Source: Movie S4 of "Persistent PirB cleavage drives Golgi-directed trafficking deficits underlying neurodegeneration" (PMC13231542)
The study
The authors examine the C-terminal fragment of PirB (PirB-CTF) in mouse neurons and test what it does to protein and vesicle transport, and whether GAT, one domain of the Golgi-associated adaptor protein GGA3, changes this.

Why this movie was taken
It is a live-imaging test of axonal transport. Cultured hippocampal neurons from PirB knockout mice express NPY-mCherry, a marker of secretory vesicles, which should be the signal shown here in cyan (a display colour; the paper does not state it). The PirB-related plasmids also carry cytoplasmic GFP. Neurons were transfected at day 3 in culture and imaged 48 h later; the analysis used the axon segment next to the cell body. Four panels: columns +Control (left) and +GAT (right); rows +Mock (top, no PirB-CTF) and +PirB-CTF (bottom). One image per second; the printed clock runs 0:00 to 2:00, read as minutes:seconds. There is a scale bar; the related figure gives 10 µm, but the length is not stated for the movie.

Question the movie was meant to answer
How do NPY-mCherry puncta move along the axon, in which direction and how fast, with or without PirB-CTF and with or without GAT?

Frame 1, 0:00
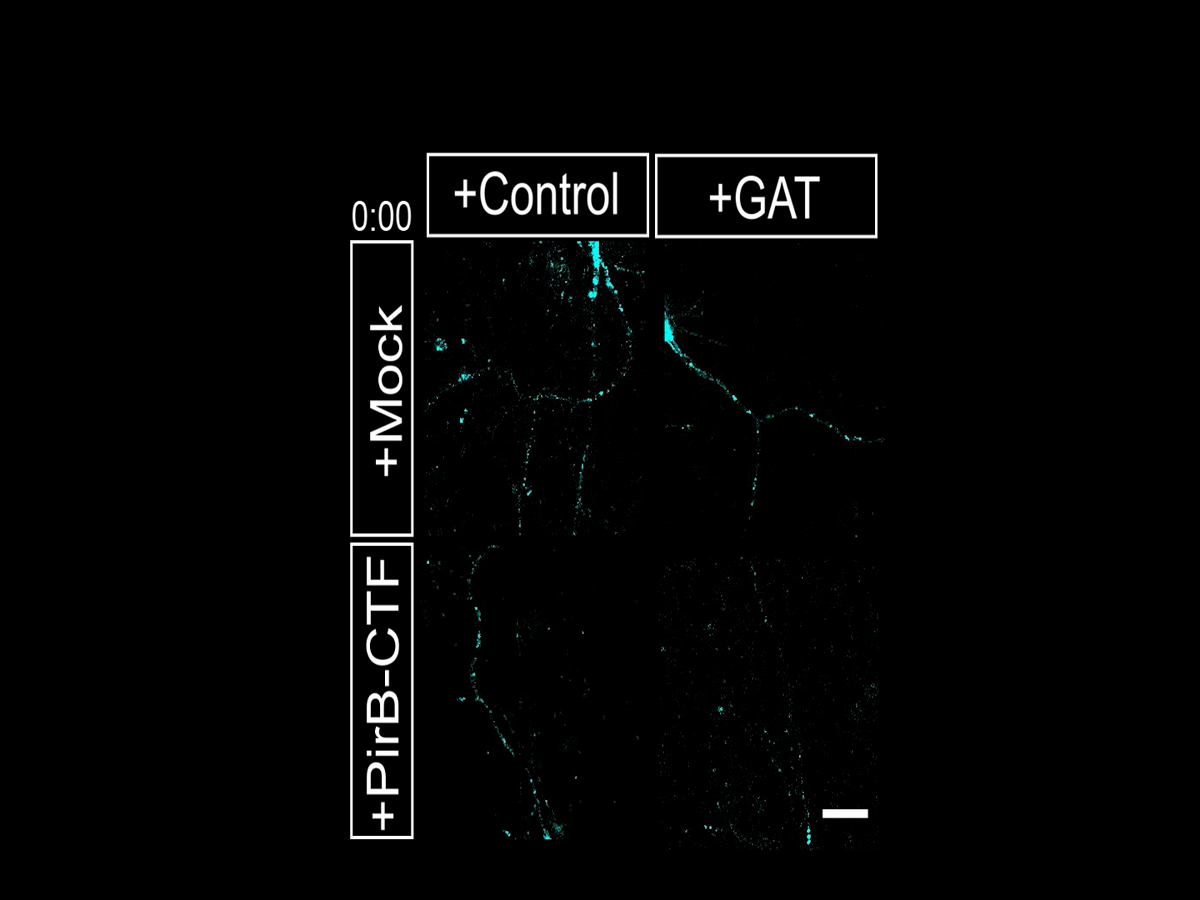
Hippocampal neurons ship neuropeptides along their axons in secretory vesicles, and NPY-mCherry, packed inside these carriers, makes them visible as puncta. In other neurons, dense-core vesicles bud from the trans-Golgi in the cell body. Kinesins, especially KIF1A, carry them outward along microtubules whose plus ends point to the axon tip, and dynein brings them back; many vesicles pause or reverse. The experiment asks whether PirB-CTF disturbs this traffic and whether GAT changes the outcome. In GGA3, GAT binds Arf-GTP and ubiquitin, so added GAT might engage sorting machinery or PirB-CTF itself, but that is a guess. The PirB knockout background removes the neurons' own receptor.

At the start, all four neurons already hold vesicles strung along thin processes. In both Mock neurons the marker is densest in what is probably the cell body or its base, at the panel edge, and the Mock+GAT process forks, giving vesicles two routes. The PirB-CTF neuron has a well-filled process, whereas PirB-CTF+GAT shows sparser, fainter puncta against a speckled background. Expression and focus could explain that difference. Neither PirB-CTF panel shows a clear cell body, so outward and inward are uncertain there. One frame cannot separate moving from stationary vesicles.

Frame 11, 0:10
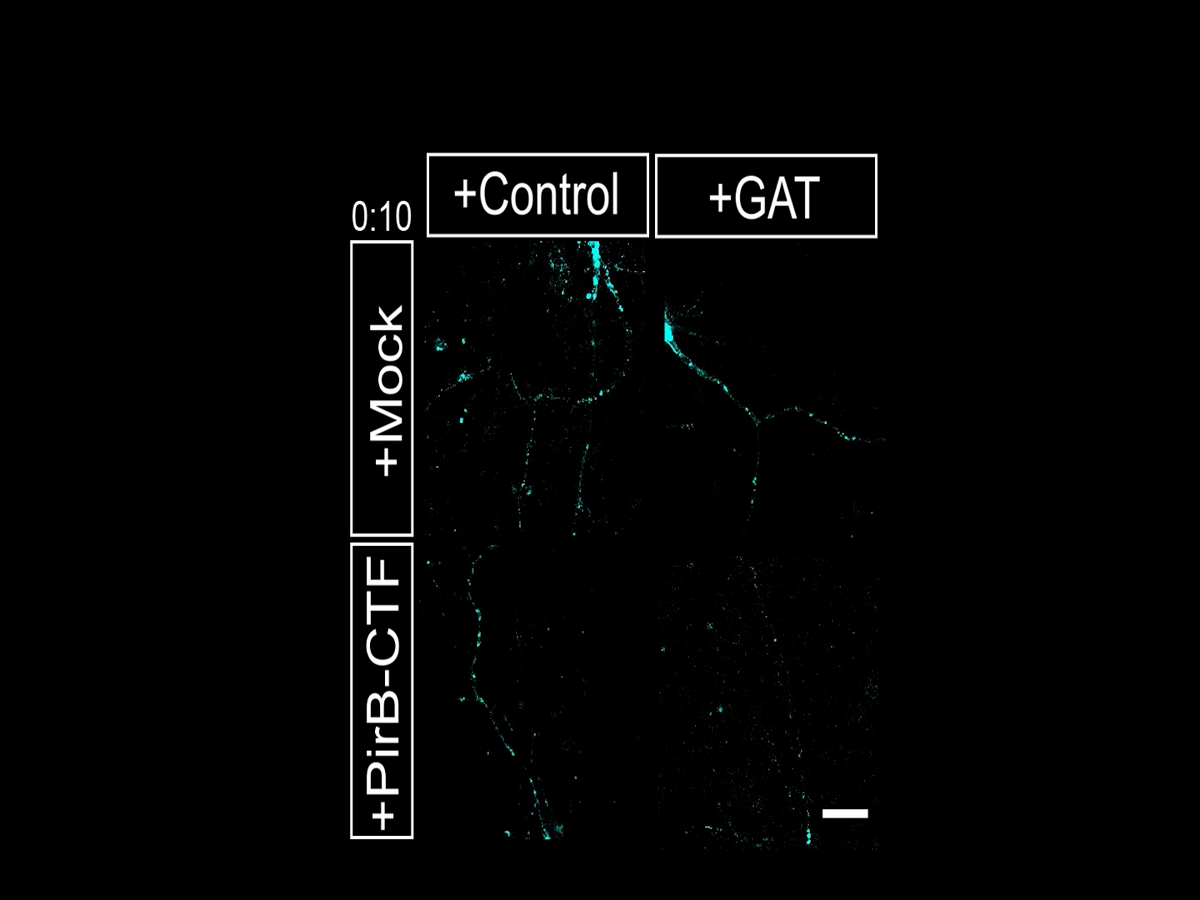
Within ten seconds, motors are already moving some of the cargo in three of the four neurons. In Mock+GAT, one bright NPY-mCherry vesicle shifts about 2.5 µm along the trunk toward its bright end, and another in the outer branch moves a similar distance toward the fork. If the bright trunk end is the cell body, both go inward, as dynein would carry them. In PirB-CTF+GAT, a vesicle runs about 3.5 µm down the upper process, near 0.35 µm per second, and in PirB-CTF alone one shifts nearly 3 µm toward the lower end. Distances assume a 10 µm bar and allow for the movie's vertical stretch. In mouse hippocampal neurons, moving dense-core vesicles average about 0.2 µm per second (PMC4341531), so such speeds are ordinary.

The brightest accumulations hold their places: the clusters beside the Mock+Control process, the bright stretch in PirB-CTF, and the deposit low in PirB-CTF+GAT. They may be paused or captured vesicles, or marker held in larger compartments. Because stationary cargo appears in Mock neurons too, its presence alone is not evidence that PirB-CTF blocks transport.

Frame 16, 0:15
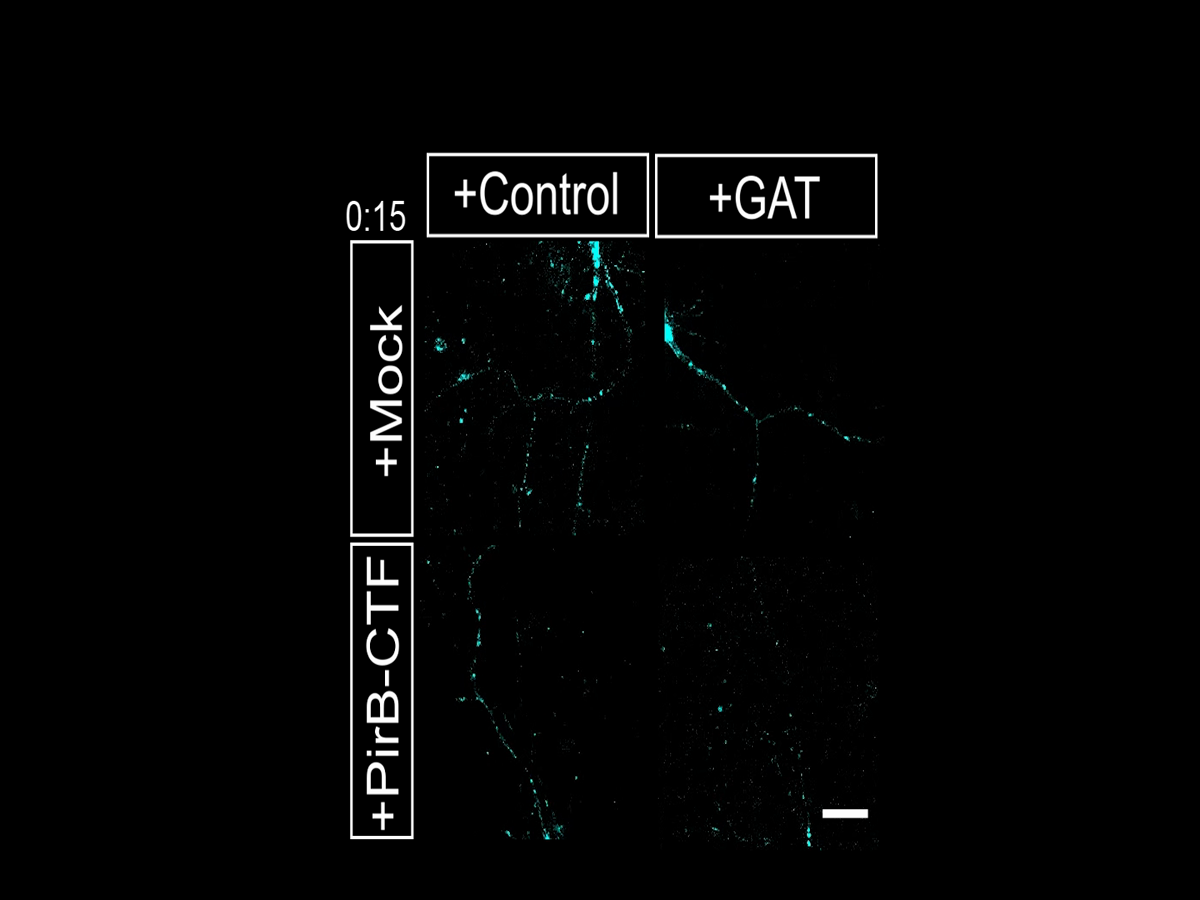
Much of the bright NPY-mCherry cargo is parked rather than travelling in these five seconds. In the Mock+GAT neuron, the prominent punctum in the descending branch and several in the other branch stay nearly in place. The bright stretch of the PirB-CTF process and the low deposit in PirB-CTF+GAT also persist. In other neurons, dense-core vesicles often wait between runs, when motors disengage or oppose one another or vesicles are captured locally, keeping neuropeptide available along the axon, and this paused pool is present in both Mock and PirB-CTF neurons.

The Mock+Control neuron is the exception. Bright cargo in the first part of the loop, next to the probable cell body, draws out into an elongated carrier whose leading part advances about 2 to 3 µm away from it. That is the direction kinesin would pull, and the shape fits either a tubular carrier or a short train of vesicles. In PirB-CTF+GAT, the upper vesicle slows to a creep of about 0.6 µm, so its earlier run is giving way to a pause.

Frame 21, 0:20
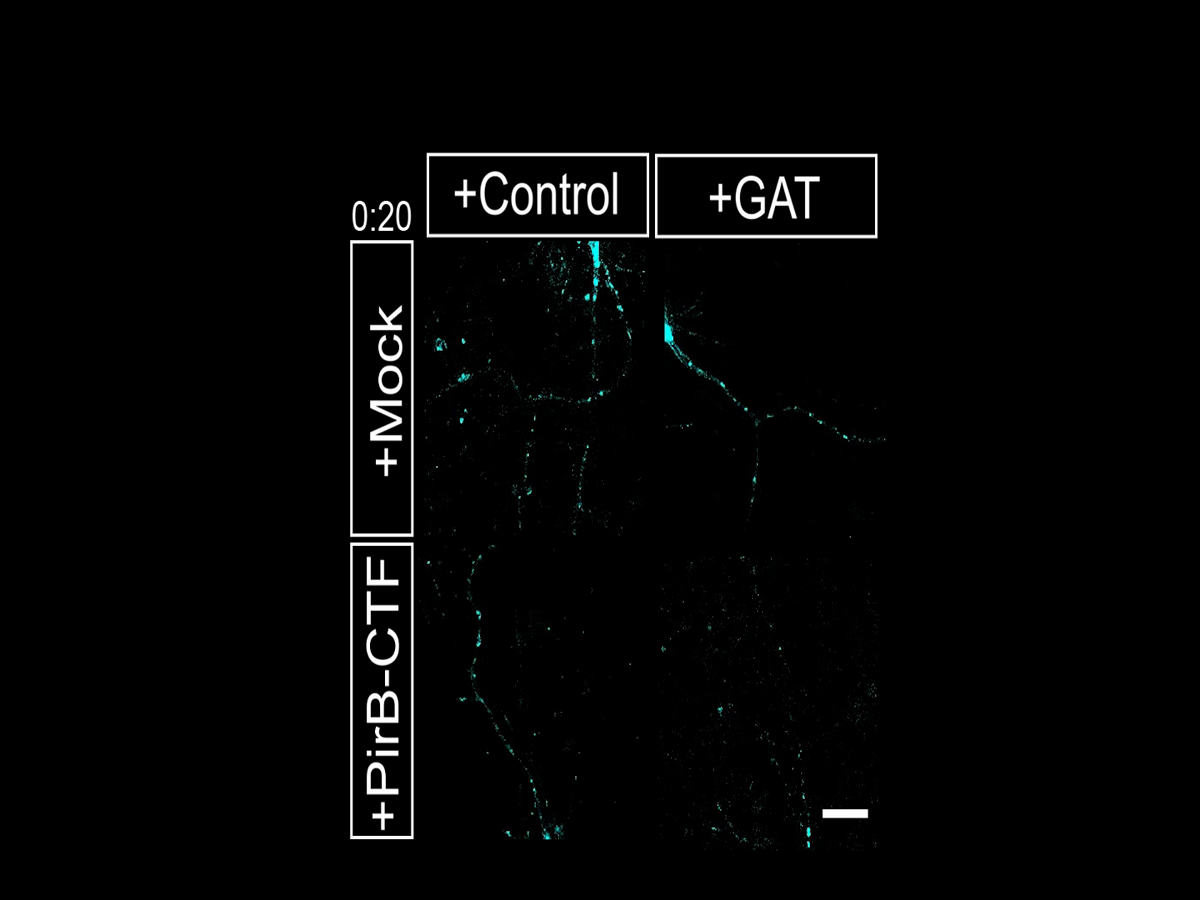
The Mock+Control neuron sends its elongated carrier out along the loop. The bright NPY-mCherry signal leaves the cargo near the probable cell body and gains about 5 µm toward the bend, close to 0.9 µm per second if the bar is 10 µm. That pace and direction fit kinesin-driven outward transport. The two bright puncta farther along the loop hold their places and spacing, so moving and parked cargo share the same process. In the descending branch of this neuron, two neighbouring puncta separate by about 2.5 µm, one outward and one back toward the branch point, so traffic there runs both ways.

In PirB-CTF+GAT, the upper vesicle gains about 1 µm down the process, and in PirB-CTF alone a vesicle in the lower process gains a similar distance toward the lower end. The bright PirB-CTF stretch and the low PirB-CTF+GAT deposit stay put.

Some immobile spots may not be waiting secretory vesicles. mCherry tolerates acid, so marker delivered to lysosomes would stay fluorescent, but this movie cannot distinguish the two.

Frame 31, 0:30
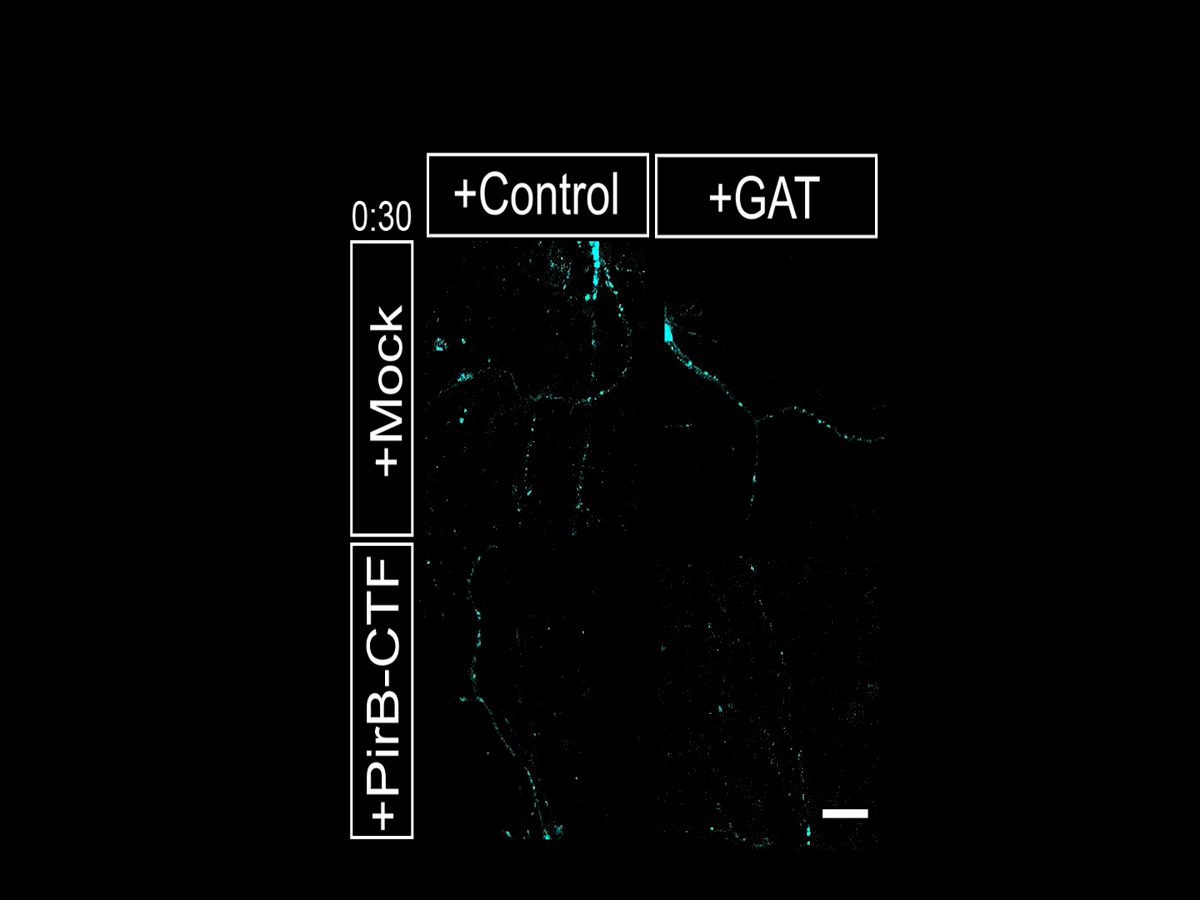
Vesicles are now travelling in all four neurons, alongside a parked pool. In Mock+Control, the elongated NPY-mCherry carrier rounds the outer bend of the loop, gaining about 6 µm away from the probable cell body at roughly 0.6 µm per second (if the bar is 10 µm), which fits kinesin-driven outward transport. The two paused puncta farther along the loop remain in place.

In Mock+GAT, a trunk vesicle and an outer-branch vesicle each move about 4 µm toward the bright trunk end, and others follow more slowly. If that end is the cell body, dynein probably carries this inward stream.

In PirB-CTF, a vesicle in the lower process advances about 3 µm toward the lower end, so cargo can move without GAT. In PirB-CTF+GAT, another vesicle enters at the upper end and moves about 2.5 µm down. Outward and inward remain unknown in both. The bright PirB-CTF stretch and the punctum in the descending Mock+GAT branch stay put. None of this yet separates the conditions.

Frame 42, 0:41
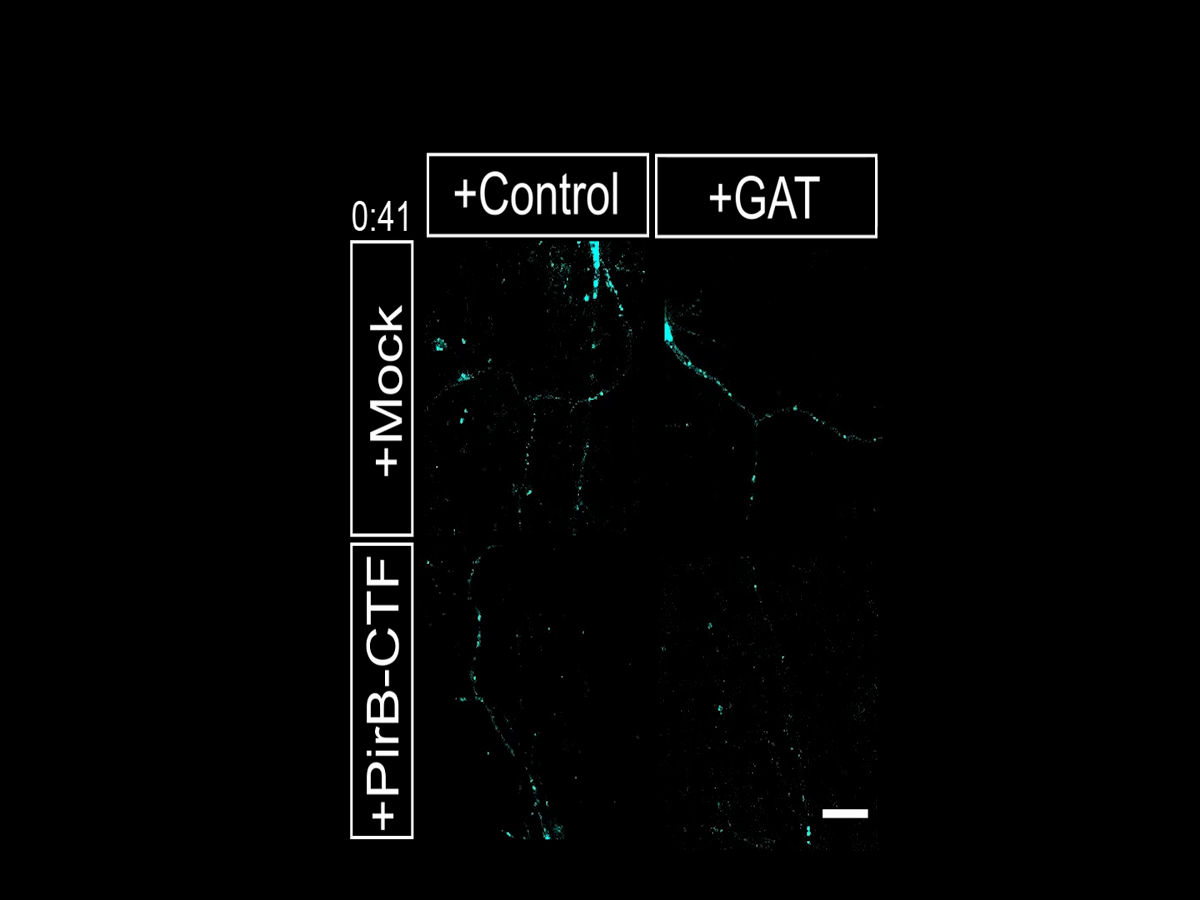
Transport continues in every neuron. In Mock+Control, the NPY-mCherry carrier covers about 8 µm farther along the loop, away from the probable cell body, at roughly 0.75 µm per second (if the bar is 10 µm), which fits kinesin. It reaches the nearer of the two paused puncta at about 0:38, passes it, and nears the second by 0:41. The nearer punctum stays in place, so a parked vesicle does not block the way.

Mock+GAT shows traffic both ways. Bright vesicles in the trunk and outer branch move 2 to 3 µm toward the bright trunk end, while a fainter one crosses the trunk toward the fork at close to 1 µm per second. If that end is the cell body, the slow stream is inward and the fast one outward.

In PirB-CTF, the lower vesicle gains about 2.5 µm more, near 0.2 µm per second. In PirB-CTF+GAT, the upper punctum shifts about 3 µm down the process, near 0.3 µm per second. The bright PirB-CTF stretch and descending Mock+GAT punctum stay parked. Single runs cannot establish an effect of PirB-CTF or GAT.

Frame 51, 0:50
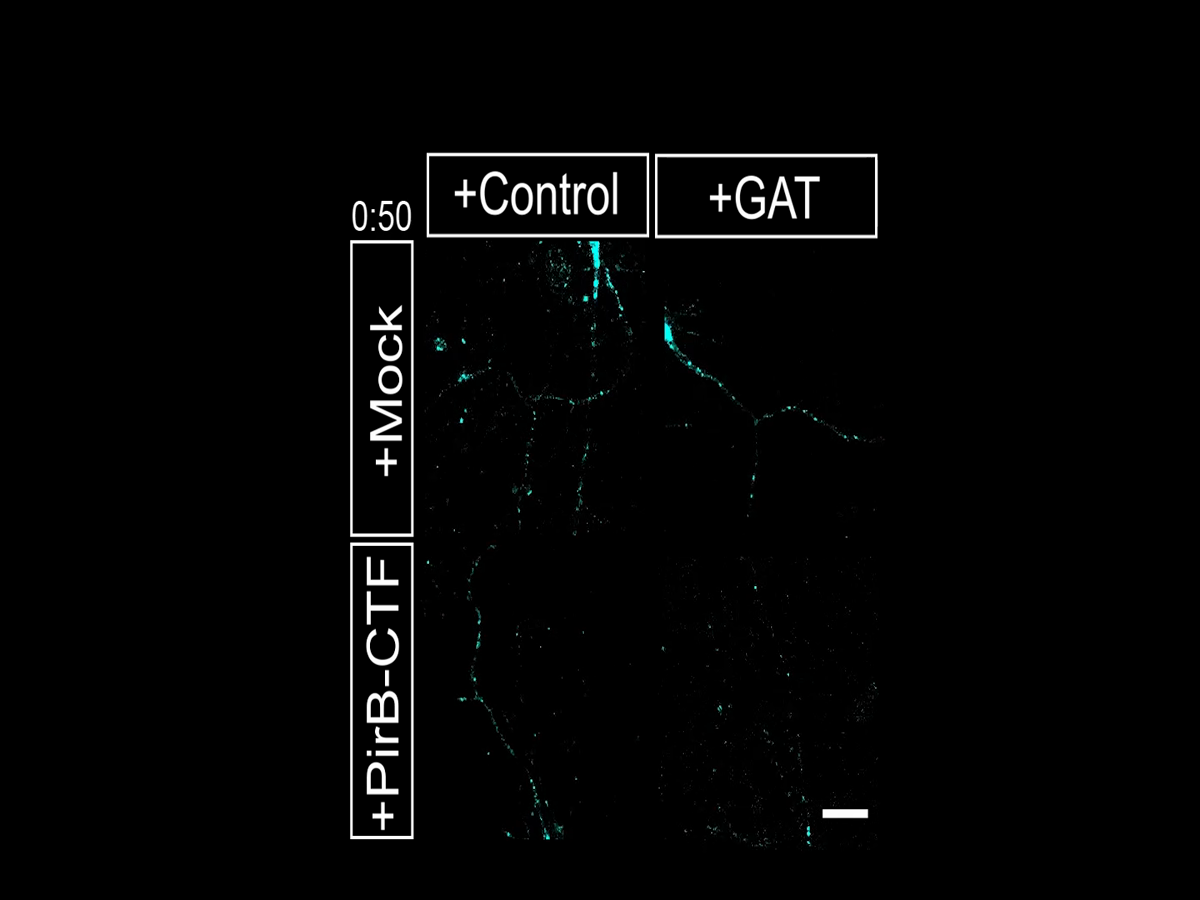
Runs and pauses alternate along the same axons. In Mock+Control, the NPY-mCherry carrier passes the second paused punctum at about 0:43, then hesitates from 0:46 to 0:49 just beyond where the straight process crosses the loop. It still gains over 4 µm, about 0.5 µm per second if the bar is 10 µm. A steady path across both paused sites favours one carrier passing through rather than a parked vesicle remobilised.

In PirB-CTF+GAT, the upper punctum stays in one place throughout, so its run ended in a pause, while the lower one advances about 3 µm the same way. Neighbouring vesicles on one process thus stop and start independently, which points to control at each vesicle rather than a process-wide stall.

In PirB-CTF, the lower vesicle gains a further 2 µm, and the upper bead of the bright stretch begins to creep the same way. In Mock+GAT, slow cargo continues toward the bright trunk end while a faint, faster vesicle crosses the fork into the outer branch. The descending Mock+GAT punctum stays parked, and no treatment effect is evident.

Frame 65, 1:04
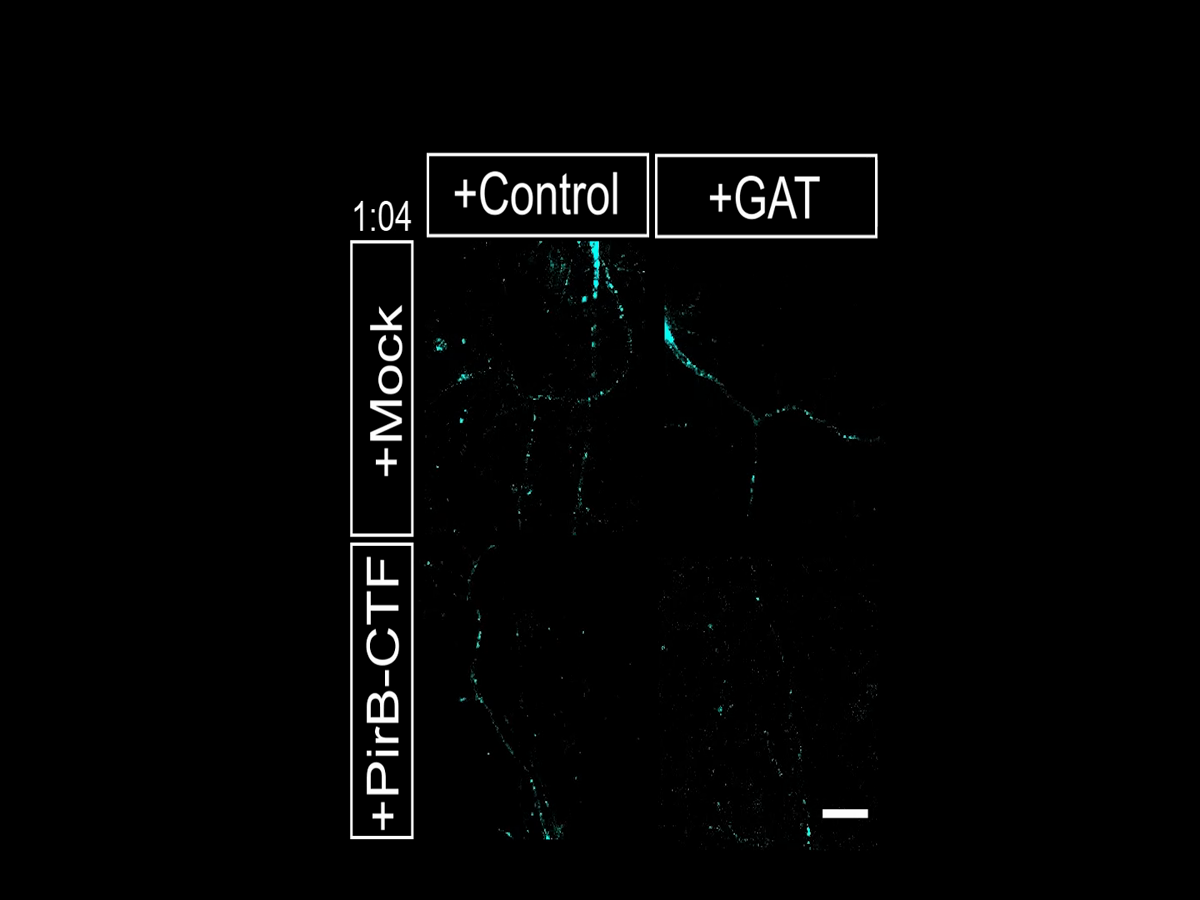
In the Mock+Control neuron, the travelling NPY-mCherry carrier reaches the branch point at about 0:58, gathers there for a few seconds, and turns into the descending branch. It covered the approach at nearly 0.9 µm per second (if the bar is 10 µm). Its motors therefore kept engaged, or re-engaged, on microtubules entering that branch. Meanwhile a small vesicle leaves the second paused site and moves about 6 µm the other way, toward the probable cell body, at roughly 0.4 µm per second, as dynein would carry it.

In PirB-CTF+GAT, the paused upper vesicle moves nearly 2 µm farther down by about 0:57, then stays put, and the lower one gains about 3 µm. In PirB-CTF, the lower vesicle gains another 2 µm, and the upper bead of the bright stretch slides about 2 µm toward its brighter neighbours. In Mock+GAT, fast faint vesicles run outward through the outer branch at about 1.2 µm per second, against the slow inward cargo.

The descending Mock+GAT punctum remains parked. Cargo moves with PirB-CTF, with or without GAT, so these runs do not show that GAT restores transport.

